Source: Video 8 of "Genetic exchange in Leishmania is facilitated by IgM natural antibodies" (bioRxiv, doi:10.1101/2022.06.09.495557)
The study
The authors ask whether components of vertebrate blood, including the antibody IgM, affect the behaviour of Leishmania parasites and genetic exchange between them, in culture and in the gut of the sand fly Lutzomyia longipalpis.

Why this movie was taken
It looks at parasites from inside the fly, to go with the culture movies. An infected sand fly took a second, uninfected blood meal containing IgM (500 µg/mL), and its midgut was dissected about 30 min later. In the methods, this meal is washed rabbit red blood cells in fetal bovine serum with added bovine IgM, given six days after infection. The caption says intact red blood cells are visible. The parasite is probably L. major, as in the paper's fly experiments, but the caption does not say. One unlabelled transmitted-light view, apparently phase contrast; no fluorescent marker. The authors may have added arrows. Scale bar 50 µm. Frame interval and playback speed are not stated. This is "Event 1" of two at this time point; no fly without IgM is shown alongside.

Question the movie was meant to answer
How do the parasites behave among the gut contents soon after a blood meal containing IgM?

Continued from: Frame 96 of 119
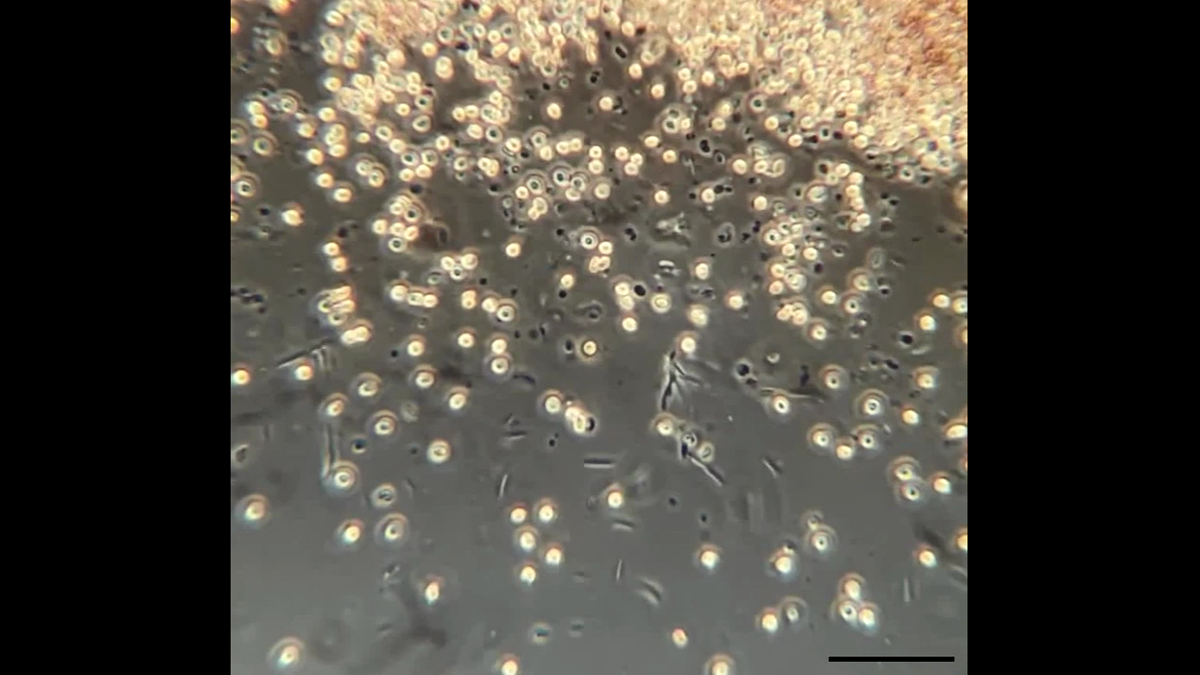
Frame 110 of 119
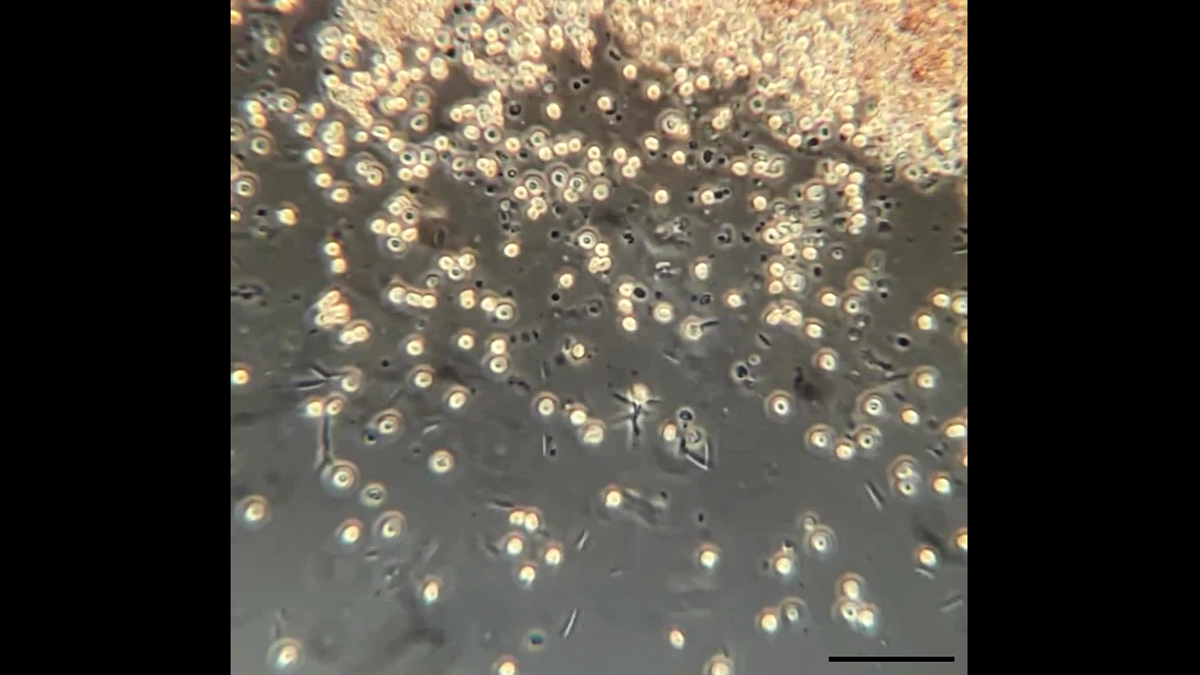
The central parasites travel again as a bound unit, this time with a red cell in tow. The loose fan first reaches down toward the blood cells beside the small tangle, then draws in and rearranges into a star with arms pointing all round. As it shifts roughly 20 µm, the red cell at its upper edge moves about 27 µm and so closes on the core, while most neighbours barely move. It could be snagged by flagella or bridged by IgM, though local stirring is possible.

The star passes close to the small tangle without visibly merging. There the extended rod, nearly two cell lengths long, bends at an elbow and then folds into a V beside its round bodies, probably two cells hinged end to end.

In the side group, rods gather into a small fan beside red cells, while the long line below them stays together, opening and closing a fork at its lower end. Free promastigotes keep changing position, so motility and selective attachment persist together.

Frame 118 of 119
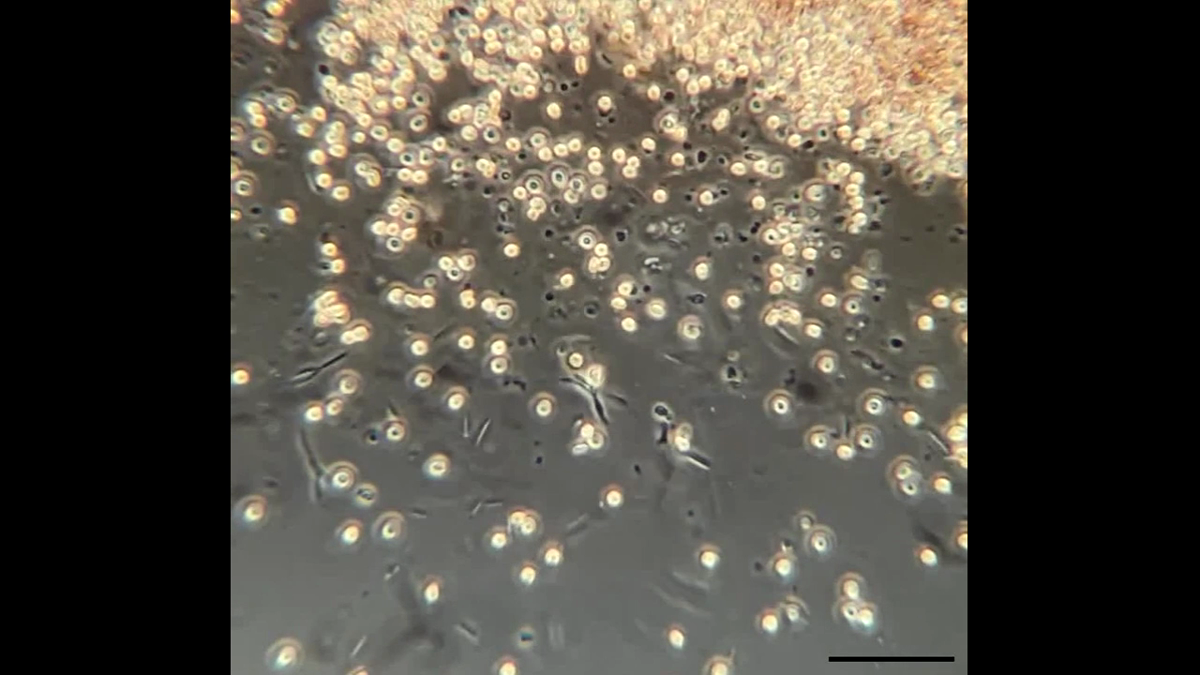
The central parasites travel once more as one bound group, and the red cell at their core comes with them. Together they move roughly 18 µm away from the small tangle while most nearby red cells barely shift, so the members' flagella probably provide the pull. This second tow strengthens the case that the blood cell is held, whether snagged or bridged by IgM. The star narrows from arms all round to a Y with a thick stem, probably as members swing alongside one another, and it ends close to another red cell without clearly joining it.

In the small tangle the V folds shut until its two limbs lie side by side, as if two cells closed like a hinge. Beside it a dark round body moves about 10 µm from its earlier position. The side fan becomes two overlapping slender bodies, and the long line below it still holds together with a forked end. Two free promastigotes meet and keep company briefly, still not clearly attached.

At the end, then, the motile cluster coexists with smaller contacts, some held and some changing, and with free swimmers. This fits IgM cross-linking, but without an IgM-free fly it cannot exclude ordinary rosetting.

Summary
*Leishmania* promastigotes in the midgut contents of this fly combined one lasting, motile cluster with smaller contacts, some held and many brief. Times are frame numbers, because the interval is not stated. At frame 1, parasites lay among intact red cells, several converging near the centre. By frame 13 these behaved as a joined star. The group opened into a sheaf (35), returned to a star (43) and spread radially (61), probably because beating cells pivoted about flexible links. It travelled in bouts, roughly 14 µm by frame 55 and 18-20 µm in each interval ending at 110 and 118, while most red cells barely shifted. Uneven flagellar beating probably supplied the pull. One red cell followed the first move part of the way, and another accompanied the last two. By 118 the group looked smaller, through focus, overlap or lost members.

A smaller tangle repeatedly tightened and loosened. To the side, cells lined up into an angled chain at red cells by frame 13, and a line of at least two parasites stayed together from about 67 to the end; other contacts there formed and broke. Free parasites still changed position throughout, so motility was not generally blocked.

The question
Partly answered. Soon after an IgM-containing meal, some parasites were held in a motile, flexible cluster or in small chains while many others moved singly or met briefly. Frames 13-61 best show persistence and rearrangement; 43-55 and 96-118 show travel as a unit. Frames 35-118 show the weaker, changeable contacts.

The movie does not show that IgM caused the clustering. The star's parasites were already close together at frame 1, no recruitment was clearly seen, and ordinary flagellar rosetting could look alike. In the study's culture movies, parasites without added dog serum or IgM were mostly single after 30 min, with a few in small crossed groups, while those in dog serum formed compact balls. That agrees with a blood factor but is not a control for this fly. There is no IgM-free fly, antibody label or view before the meal. Genetic exchange cannot be judged: no fusion or hybrid is visible.

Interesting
1. A red cell moved with the star (96-118), and another, reached by a slender line from the core, followed it by about 8 µm (43-55) while a third hardly moved. Parasites may snag or bind some blood cells, which could anchor or load a cluster. Co-movement is fairly sure, attachment less so. Test by tracking in three dimensions, pulling with optical tweezers and staining for IgM at the contact.

2. The star repeatedly changed shape without dispersing, and two hinged bodies in the small tangle folded from a line to a closed V (96-118), suggesting links confined to one end or to the flagella. Persistence is well supported; link position is a guess. Test with fast imaging of labelled flagella and IgM, then electron microscopy.

3. Only some parasites stayed attached; others met the star and left (35-43, 85-90), and the two nearby groups did not visibly merge (110). Adhesiveness may vary with developmental stage and surface glycans, or binding sites may be occupied. Selectivity is moderately sure, its cause unknown. Test by mixing stage-sorted, differently labelled parasites with and without IgM and scoring who joins.

